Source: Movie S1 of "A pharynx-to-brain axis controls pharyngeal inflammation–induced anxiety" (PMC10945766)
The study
The authors inject Complete Freund's Adjuvant (CFA), an inflammatory agent, into the mucosa of the mouse pharynx and use tracing, recording and inhibition of neurons to ask whether and how nerve pathways between pharynx and brain relate to anxiety-like behaviour. Control mice receive saline.

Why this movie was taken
To monitor norepinephrinergic neurons of the nucleus of the solitary tract (NTS) one cell at a time. DBH-Cre mice received AAV-DIO-GCaMP6m in the NTS, so Cre-expressing norepinephrinergic neurons carry the calcium indicator GCaMP6m (shown in grey, brighter when calcium rises). A GRIN lens (0.5 mm diameter) above the NTS was used for microendoscopic imaging of spontaneous activity in freely moving mice; the paper gives the CFA time point as 7 days after injection. Left panel: saline mouse; right panel: CFA mouse, a different animal and field of view. The file has 730 frames. No clock or scale bar is visible in the frames supplied; frame interval, playback speed and any image processing of the movie are not stated.

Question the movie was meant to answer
Does the frequency of spontaneous calcium transients in these neurons differ between saline and CFA mice, and if so, how?

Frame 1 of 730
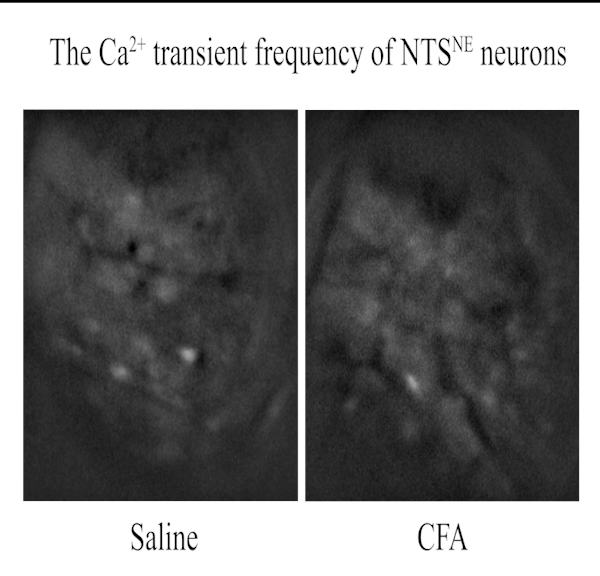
The norepinephrinergic neurons of the NTS sit where visceral sensation enters the brainstem. From other work, glossopharyngeal and vagal afferents from the pharynx release glutamate in the NTS, and its norepinephrinergic (A2) cells project to forebrain regions that shape arousal and stress responses, including the hypothalamus, amygdala and bed nucleus. When such a neuron fires, calcium enters through voltage-gated channels and GCaMP6m brightens; it dims over roughly a second or more as calcium is cleared, so a transient usually reports a burst of spikes rather than one spike. The experiment asks whether an inflamed pharynx changes how often these bursts occur without any imposed stimulus.

At this moment few cells stand out in either animal. In the saline mouse, two compact somata are clearly bright and a few rounder, dimmer ones are probably resting or out of focus; in the CFA mouse, one elongated cell stands out from a diffuse glow, likely out-of-focus cells and neuropil. Dark branching lines crossing the tissue are probably blood vessels absorbing light. A single frame cannot separate a transient from high resting calcium or strong indicator expression, and the two fields hold different cells, so brightness here says nothing yet about frequency; only repeated rises and falls within the same neuron will.

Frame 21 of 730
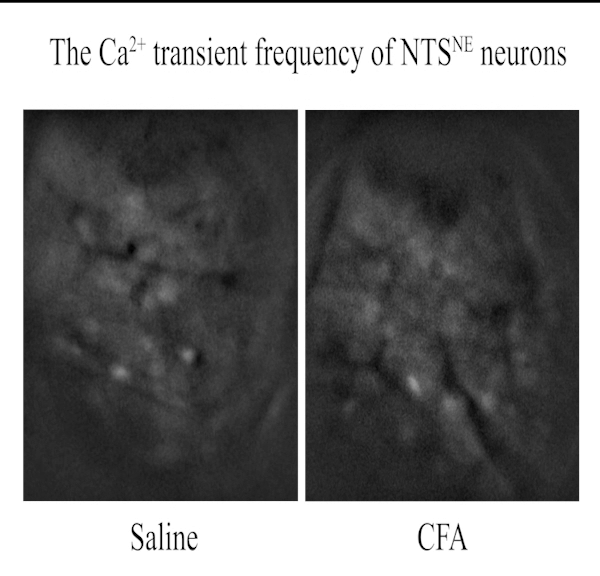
One norepinephrinergic neuron in the saline mouse is probably clearing calcium after a burst that began before the movie did. The brighter of its two compact somata loses about a third of its signal over the interval, while the other stays about as bright. Loss in one cell but not its neighbour argues against bleaching or a field-wide change, and suggests that pumps and exchangers are lowering calcium as GCaMP6m releases it. A small round cell just below the round central cell then brightens and is still rising at the end. The field hardly shifts and the change is confined to one soma-sized spot, so this is probably the first burst to start.

In the CFA mouse, the elongated neuron stays bright without a clear rise or fall, so it may have high resting calcium or strong indicator expression. A compact soma beside the large dark vessel brightens within about ten frames and then holds. The vessel darkens only afterwards, so a calcium rise explains this onset better than tissue movement. Neither field shows a complete transient yet, so their frequencies cannot be compared.

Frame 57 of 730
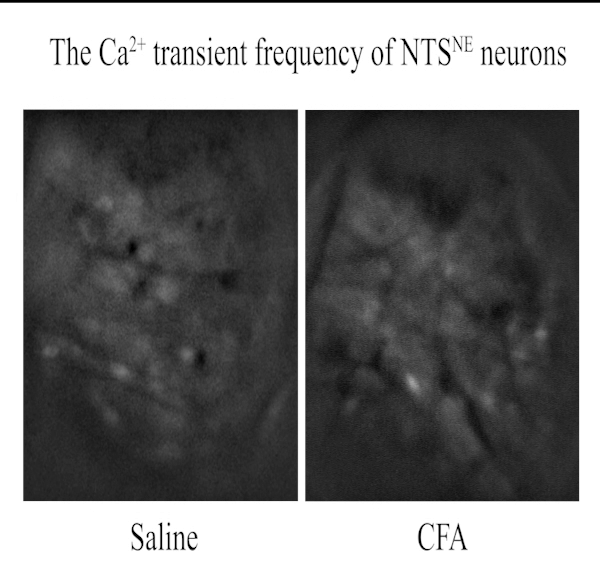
Single norepinephrinergic neurons in the saline mouse now fire one after another, not together. The small cell just below the round central cell peaks early and fades to near its starting level, the first nearly complete transient in the movie. An elongated cell below the two compact somata then brightens abruptly, peaks, and has lost roughly half its signal by the end. As it declines, a soma at the edge of the field lights up, and finally a third near the upper vessels, still climbing at the end. Their staggered onsets suggest that each cell bursts on its own synaptic drive or intrinsic excitability. Both compact somata are dimmer, consistent with slow calcium clearance, though slight defocus could contribute.

In the CFA mouse, a small soma at the margin of the field switches on and is near its peak at the end, while the elongated neuron remains steadily bright. The soma beside the large vessel fades again; the vessel pales at the same time, so movement may contribute. These few onsets show spontaneous activity in both animals and are too few to compare frequencies.

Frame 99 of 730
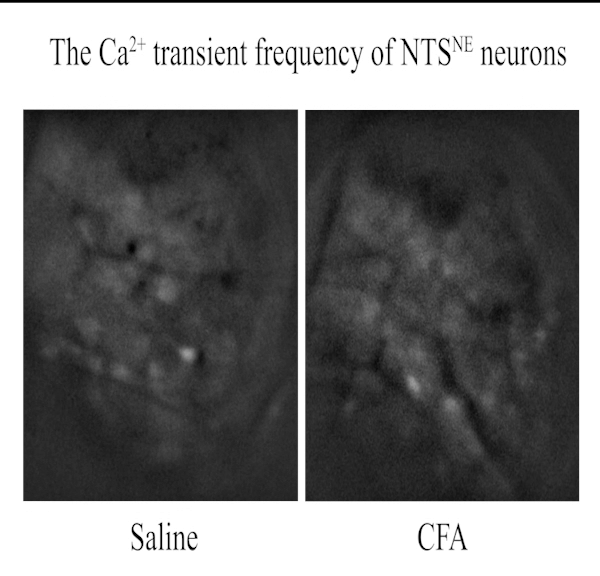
A strong burst now loads one norepinephrinergic neuron of the saline mouse with calcium in both soma and process. One of the two compact somata brightens steeply, and a thin neurite shows with it, running from the soma past the lower side of the round central cell. Soma and neurite rise within a few frames of each other. By the end the neurite has fallen below half its peak while the soma keeps about two thirds of its rise, so the process loses calcium signal faster even in proportion. Its higher surface-to-volume ratio probably explains this. The neurite is probably a dendrite invaded by back-propagating spikes, but an axon cannot be excluded. Two cells farther toward the side brighten weakly as this burst begins, while the edge and upper-vessel somata decline from their transients.

In the CFA mouse, the soma beside the large vessel brightens again. The rise starts before the vessel darkens, so a real transient is likelier than movement alone. The marginal soma fades, the elongated neuron dims slightly, and a soma adjoining it brightens weakly at the end. Both animals remain active, still with too few events to compare frequency.

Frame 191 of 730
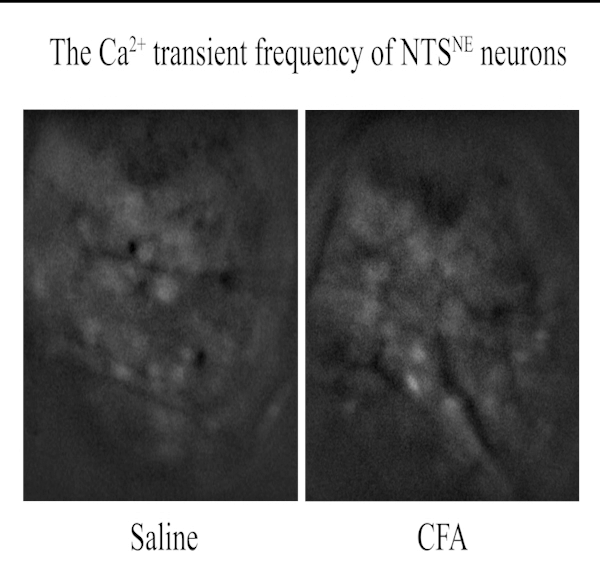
Norepinephrinergic neurons in both animals keep bursting one at a time, and the CFA mouse now gives a clear repeat within a single cell. Its marginal soma, which had faded, brightens again, peaks and declines: two events in one neuron, the kind of evidence a frequency measure needs. The soma adjoining the elongated neuron then brightens strongly, peaks and has lost about a third of its rise by the end. The vessels sharpen around its onset, but the signal outlasts that change, so a calcium rise is likelier than movement alone. The elongated neuron remains bright, and the soma beside the large vessel sinks, then partly recovers.

In the saline mouse, the strongly loaded soma clears its calcium gradually, while a cell just below it brightens weakly. The round central cell then flares and decays, so it is an active neuron, not merely out-of-focus glow. A small cell beside the other compact soma peaks shortly afterwards, its second rise after a weaker one during the neurite-bearing cell's burst. The central flare follows its neighbour's burst, but one such sequence cannot show that they are connected. The two fields still cannot be ranked by frequency.

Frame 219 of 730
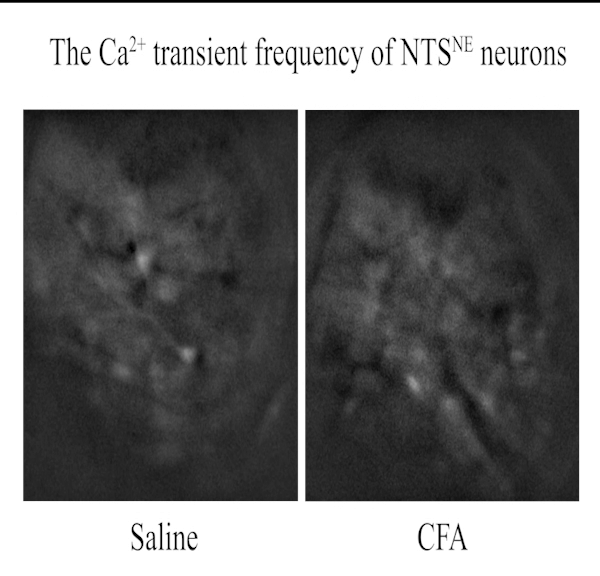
Two norepinephrinergic neurons in the saline mouse burst in succession, one for the first time in the movie and one again. The soma beside the upper vessels, quiet until now, brightens over a few frames and peaks. A thin process lights with it and runs up between the vessels, so this second cell also loads calcium into a neurite. It is only beginning to fade when the compact soma that earlier revealed a neurite lights up abruptly. The same neurite returns past the lower side of the round central cell, rising with its soma, as expected if spikes invade a dendrite. The round central cell meanwhile dims, and the unsynchronised onsets of these two strong bursts still favour separate drive to each.

In the CFA mouse, the soma adjoining the elongated neuron keeps losing signal, down to about half its peak, while its neighbour stays bright, so its event now looks like a transient ending with calcium clearance. Several small spots, mainly across the large vessel, brighten together. The vessel edges change with them, so movement or a focus shift may explain part of this. Repeated events now appear in both animals, still too few to rank frequency.

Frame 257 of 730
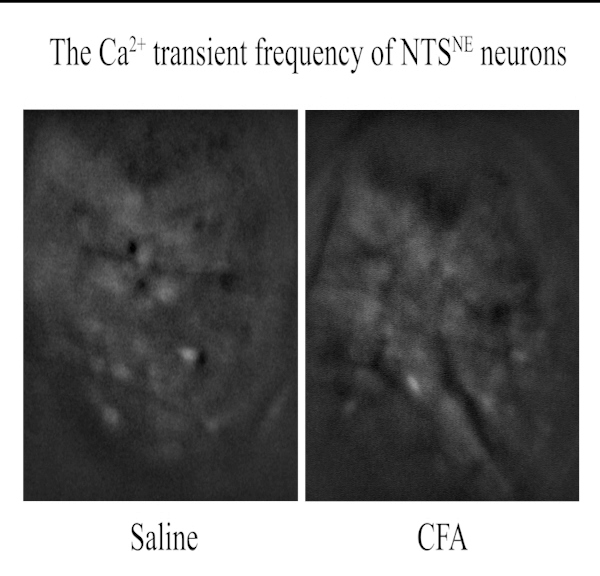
The norepinephrinergic neurons of the saline mouse keep bursting in turn, and the strongest burst again exposes different calcium time courses in soma and process. The compact soma and its neurite peak together. The neurite then falls to half its rise in about 10 to 14 frames, whereas the soma takes about 28, so the difference is one of rate and not only of a weak signal lost in background. Faster clearance in the thin process probably explains it. Fully lit, the neurite forks below the round central cell, and a short process shows on the opposite side of the soma; more than one branching process fits dendrites without proving it.

Meanwhile the soma beside the upper vessels fades. A small cell near the other compact soma brightens and dims, having started its rise with the neurite-bearing cell. The elongated cell farther below switches on at the end, its second event.

In the CFA mouse, the elongated neuron stays bright, two earlier-active somata keep fading, and no clear new transient starts. This quiet stretch is too short to rank the animals.

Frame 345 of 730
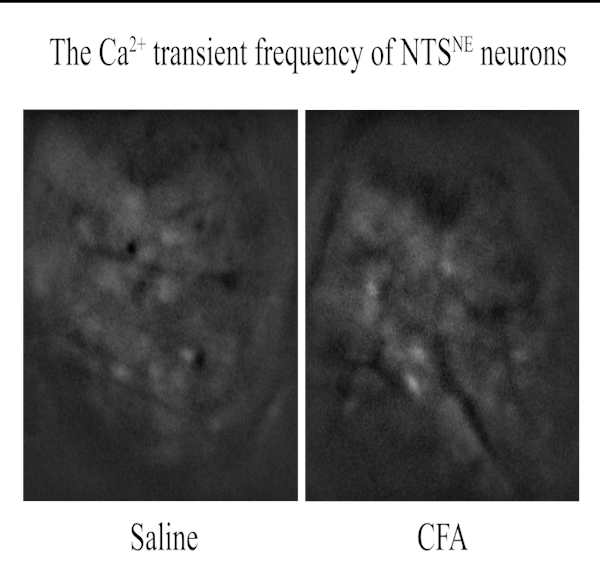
Several norepinephrinergic neurons in the CFA mouse now become active with overlapping calcium rises, ending its quiet stretch. Part of an elongated patch away from the vessels brightens over tens of frames and is only partly dimmed at the end. The change fills one compact, soma-sized area, so it is probably a single cell spiking for long enough to keep pace with calcium clearance. A small cell higher up brightens and mostly fades. Late on, the soma adjoining the persistently bright elongated neuron lights up abruptly, another clear burst, and a spot near the centre starts to brighten. The vessels change little around the patch, so movement explains its onset poorly; shared afferent drive is possible but untested.

In the saline mouse, the elongated lower cell fades quickly, and a cell below the compact soma that bore the neurite flares and decays. That compact soma dims, then bursts again at rather over half its first visible burst's size, and its neurite shows faintly. A cell above the upper vessels, not active before, then peaks and declines. Both animals remain active, so one busy CFA stretch does not establish a higher frequency.

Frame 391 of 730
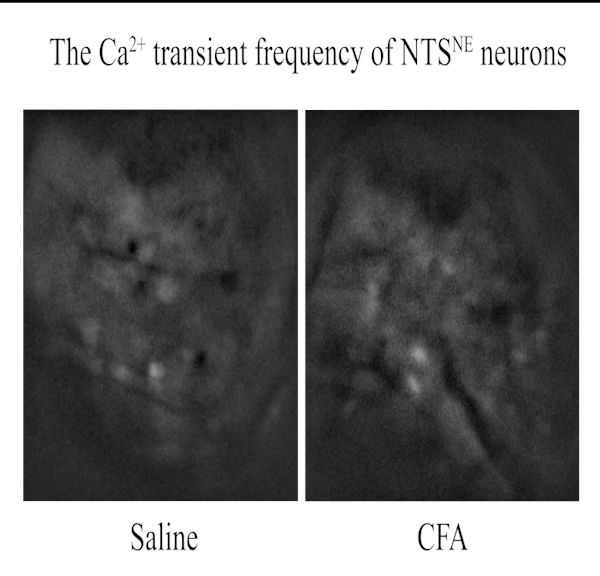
Three norepinephrinergic neurons in the saline mouse burst in quick succession, while much of the CFA mouse's overlapping activity subsides. In the saline mouse, an irregular soma toward the side of the field brightens first and fades slowly, and the small cell near it rises weakly just after. A compact soma in the lower cluster then rises abruptly, triples its signal within about ten frames and is only partly dimmer at the end. This fast rise and slower fall fits rapid calcium entry during a burst followed by clearance. The cell above the upper vessels and the neurite-bearing soma beside the small dark spot meanwhile lose signal, so not all neighbours are in the same phase, which a field-wide brightness change cannot explain.

In the CFA mouse, the soma adjoining the elongated neuron stays bright throughout, unlike its earlier burst, which faded. Sustained spiking probably keeps its calcium high. The patch away from the vessels weakens, and the marginal soma starts a third event as the interval ends. A prolonged rise counts as one event, so brightness and event frequency can diverge; this interval does not show CFA bursting more often.

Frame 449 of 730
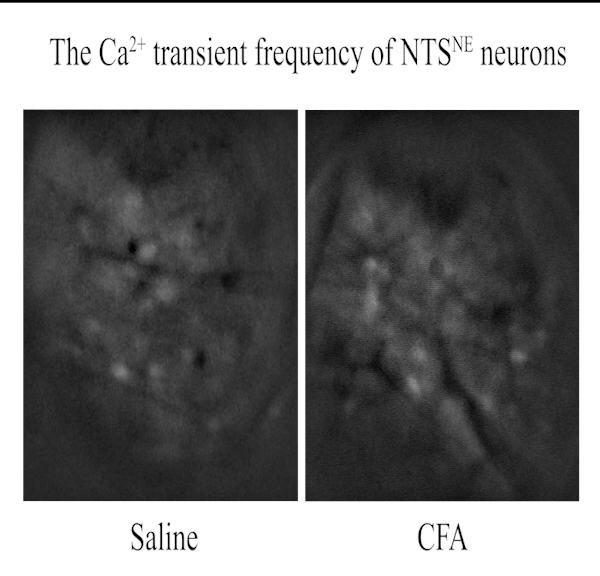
Norepinephrinergic neurons in the CFA mouse start a new, staggered run of bursts, while the saline mouse mostly clears calcium from earlier ones. In the CFA mouse, the marginal soma completes its third rise and begins to fade. A cell in the upper part of the field then brightens, peaks and partly fades. Next the lower part of the elongated patch rises almost together with a compact spot above it. The part of the patch active earlier keeps dimming, so the patch holds at least two separately active units; the lower part and the spot could be one neuron with its process or two cells sharing input. A soma across the large vessel also brightens and is still climbing at the end, when a central cell begins to rise. The soma adjoining the elongated neuron slowly dims, so its long plateau is ending.

In the saline mouse, a small cell at the upper edge brightens briefly. The compact soma in the lower cluster decays as its neighbour, the compact soma lit at the start, brightens again. The irregular soma fades, and a cell beside the upper vessels rises late. The CFA mouse shows the more conspicuous onsets here, but one short stretch from different cells and animals cannot establish a frequency difference.

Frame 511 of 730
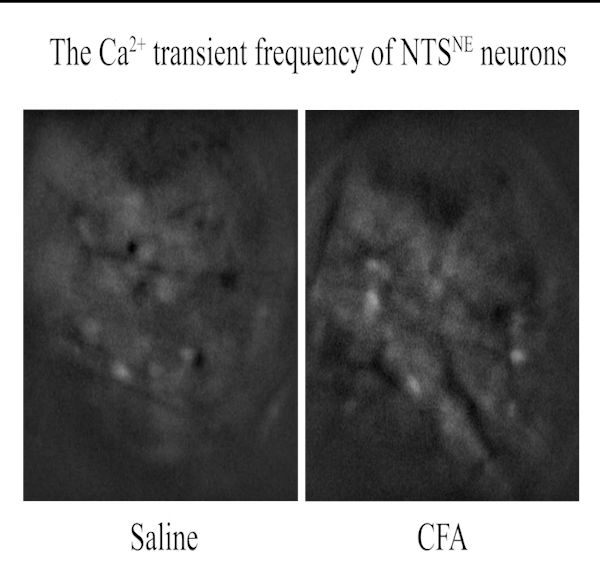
Norepinephrinergic neurons in the saline mouse burst in sequence again, while those in the CFA mouse overlap more but with slower calcium changes. In the saline mouse, the cell beside the upper vessels peaks first and fades. The neurite-bearing soma beside the small dark spot then rises quickly, with its neurite visible again, and declines over the rest of the interval, as expected when calcium entry stops and clearance continues. The compact soma that was bright at the start of the movie then rises further to its strongest signal so far, a second burst on top of its earlier one, and partly fades.

In the CFA mouse, the soma adjoining the elongated neuron finally loses its signal, ending its plateau. A central cell brightens and slowly fades, and the upper cell also dims. The soma across the large vessel and the lower part of the patch stay bright, probably through continued spiking. Several small spots near that soma brighten late, but the vessels sharpen over the same period, so a focus change is possible. More cells lit together reflects longer events as well as new ones, so frequency still needs counting cell by cell.

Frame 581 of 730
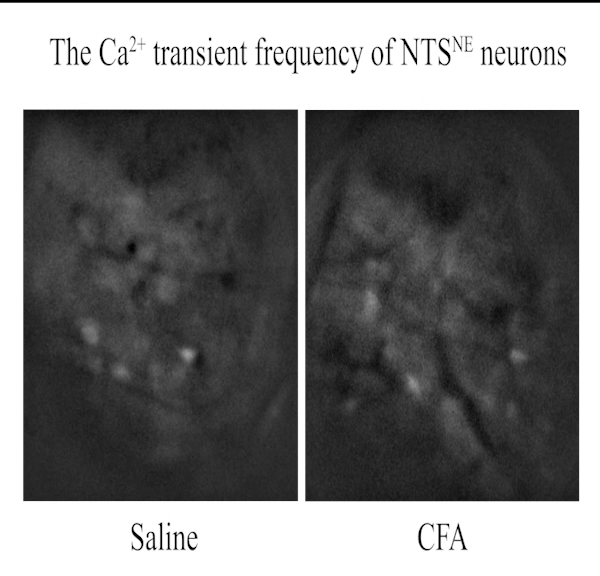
The neurite-bearing norepinephrinergic neuron of the saline mouse fires its strongest burst so far, the fifth in which its process can be seen. Its soma and neurite brighten together within a few frames, and the neurite again forks below the round central cell. The neurite then falls to half its rise well before the soma, which is still clearly above its starting level at the end. The same branches and the same faster decay recur, so this is a stable property of the cell. As this soma decays, the compact soma lit at the start of the movie brightens, and a few frames later the irregular soma toward the side and the small cell near it switch on almost together, so neighbours are sometimes, though not usually, in step.

In the CFA mouse, the spot above the elongated patch, the lower part of the patch, the central cell and the soma across the large vessel lose signal, while a small cell higher up brightens slowly and fades. The elongated neuron, which had sagged over recent intervals, starts to recover, and the soma beside the large vessel begins to rise late. Here the saline mouse shows the clearer onsets, so the apparent ranking changes with the stretch examined.

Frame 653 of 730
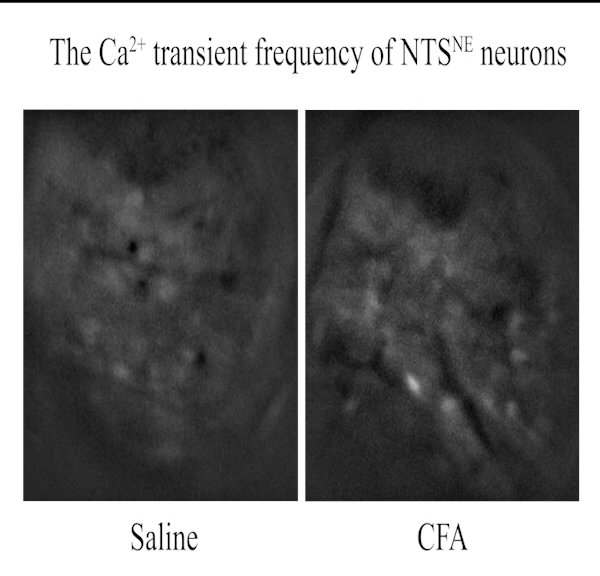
Several saline norepinephrinergic neurons fire in turn while others clear calcium. The neurite-bearing soma beside the small dark spot dims steadily. The irregular soma toward the side peaks, fades and then fires again more weakly, and the small cell near it also peaks. A cell above the upper vessels, quiet until now, brightens abruptly with a long thin process, then loses signal gradually; a small spot at the upper edge fires twice. The cells active near the upper vessels in earlier intervals were different ones, so this region bursts often because it holds several cells, not one fast repeater. By the end, no saline cell is strongly bright.

In the CFA mouse, the soma beside the large vessel and the elongated neuron brighten together early, with a small marginal spot. The vessel soma then loses much of its rise while the elongated neuron stays raised, so the latter's calcium is not constant. The elongated patch fades, consistent with clearance after its long activation. In the last few frames both somata climb again. Small spots across the vessel brighten late, but tissue shifts slightly, so movement may contribute there.

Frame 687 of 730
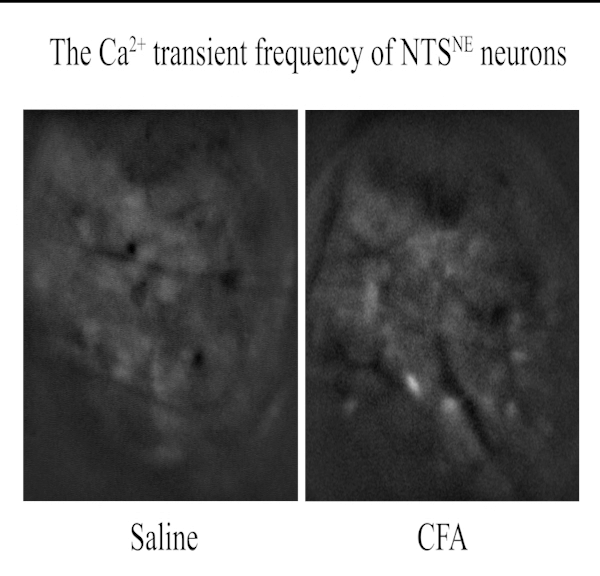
Several CFA norepinephrinergic neurons brighten almost together at the start of this interval. The elongated neuron jumps to its brightest level of the movie and stays there, the soma beside the large vessel rises again and slowly fades, and two cells in the upper field switch on and hold. The part of the elongated patch that fired first brightens once more soon after. The changes are confined to compact somata and the vessel outlines hardly change, so movement explains them poorly; a shared input is possible but not shown. These are new onsets as well as lasting signals, and here the CFA mouse is clearly the more active.

Norepinephrinergic neurons in the saline mouse are mostly quiet: no soma fires a strong burst, and the neurite-bearing one beside the small dark spot loses its remaining signal, as expected when calcium clearance outlasts spiking. A small spot at the upper edge brightens and fades, another in a close series of brief transients. Late on, the lower cluster brightens diffusely, but dark vessel-like lines and a pale streak sharpen there at the same time. A focus shift or tissue movement therefore explains this better than many cells firing together.

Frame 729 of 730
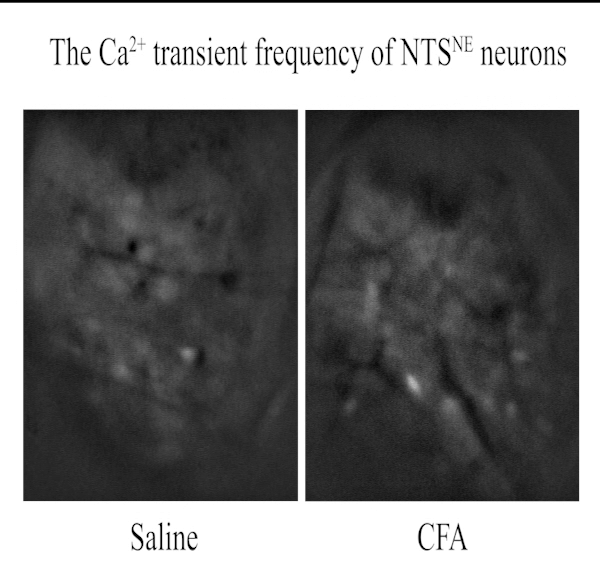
The neurite-bearing norepinephrinergic neuron of the saline mouse ends its quiet spell with another strong burst. Its soma, the one beside the small dark spot, and its forked neurite rise together within a frame or two. The neurite then drops below half its rise while the soma is only partly dimmer. The near-simultaneous rise gives no clue to where spikes begin. Neighbours change little, so the cell again bursts out of step.

In the CFA mouse, the soma beside the large vessel and two cells in the upper field gradually dim, probably as long spiking slackens. The elongated neuron and the first-active part of the patch stay bright, and no strong new burst is clear.

Across the movie, saline cells mostly gave discrete transients, while several CFA cells held longer, overlapping signals. Counting clear rises with one criterion gives 30 in 19 active saline cells and 23 in 17 active CFA cells, but CFA events last longer, with a median width at half height of about 52 frames against 30. The contrast in this pair is therefore in duration, not in a higher CFA event count, provided both panels play at the same rate. Frequency needs event counts per neuron across mice.

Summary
Norepinephrinergic NTS neurons receive visceral input and, from other work, project to forebrain regions that shape arousal and stress (PMC13267932). Spiking admits calcium, which GCaMP6m reports; clearance then dims the cell, so each transient probably marks a burst. Times are frame numbers because the interval is unstated.

In the saline mouse, cells mostly burst in turn: several somata between frames 11 and 57, then one neuron with a visible neurite, peaking near frame 83. That neuron burst again near frames 229, 307, 465, 543 and 709, its neurite lighting each time. At least five different cells near the upper vessels fired, two of them with a visible process (near frames 211 and 609).

In the CFA mouse, a marginal soma fired twice by frame 191 and again near frame 397. Little began between frames 219 and 257, then cells overlapped from about frame 280. A soma adjoining the elongated neuron held a plateau until about frame 405 and lost it by 511. Two units within one patch were active at different times. The elongated neuron sagged to about frame 545, then rose in steps, the last near frame 650, when several cells brightened almost together.

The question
The movie answers this only partly, and by itself does not show a higher frequency after CFA. With one criterion for a clear rise, saline gives 30 events in 19 active cells and CFA 23 in 17 (about 1.6 and 1.4 per active cell); stricter or looser criteria do not reverse this. The balance shifts with the stretch: saline has more onsets before frame 257 and in frames 511–581, CFA in frames 391–449 and after frame 581. More CFA cells are lit at once mainly because their signals last. One animal per group, different fields, an unstated playback rate and cells that never fire limit any ranking. Deciding requires event counts per neuron from several mice per group.

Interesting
1. CFA events last longer: median width at half height is about 52 frames against 30 in saline, with the longest plateaus in frames 345–405 and 449–581. The difference is clear within this pair, but one animal each, and equal playback of both panels is assumed. Inflammation might prolong spiking or slow clearance. Measure event duration and decay across mice, and record spikes in slices from both groups.

2. One saline neuron lights a forked neurite in six bursts. Soma and neurite rise within a few frames of each other, and the neurite usually falls to half its own peak sooner (about 10–14 against 28 frames near frame 229), so the difference is not just a weak signal lost in background. Spike invasion of a dendrite and faster clearance in the thin process are probable only. Two-photon imaging with patch recording would test this.

3. CFA onsets coincide more often than chance when each cell's event times are shuffled (13 close pairs against about 6 expected), notably near frames 649–663. Saline is less clear: 13 against about 9 with the same criterion, though weaker events also cluster. Shared afferent drive could align cells, but movement accompanies one CFA cluster near frames 193–205. Confidence is low to moderate. Repeat in more mice, then silence pharyngeal afferents while imaging.

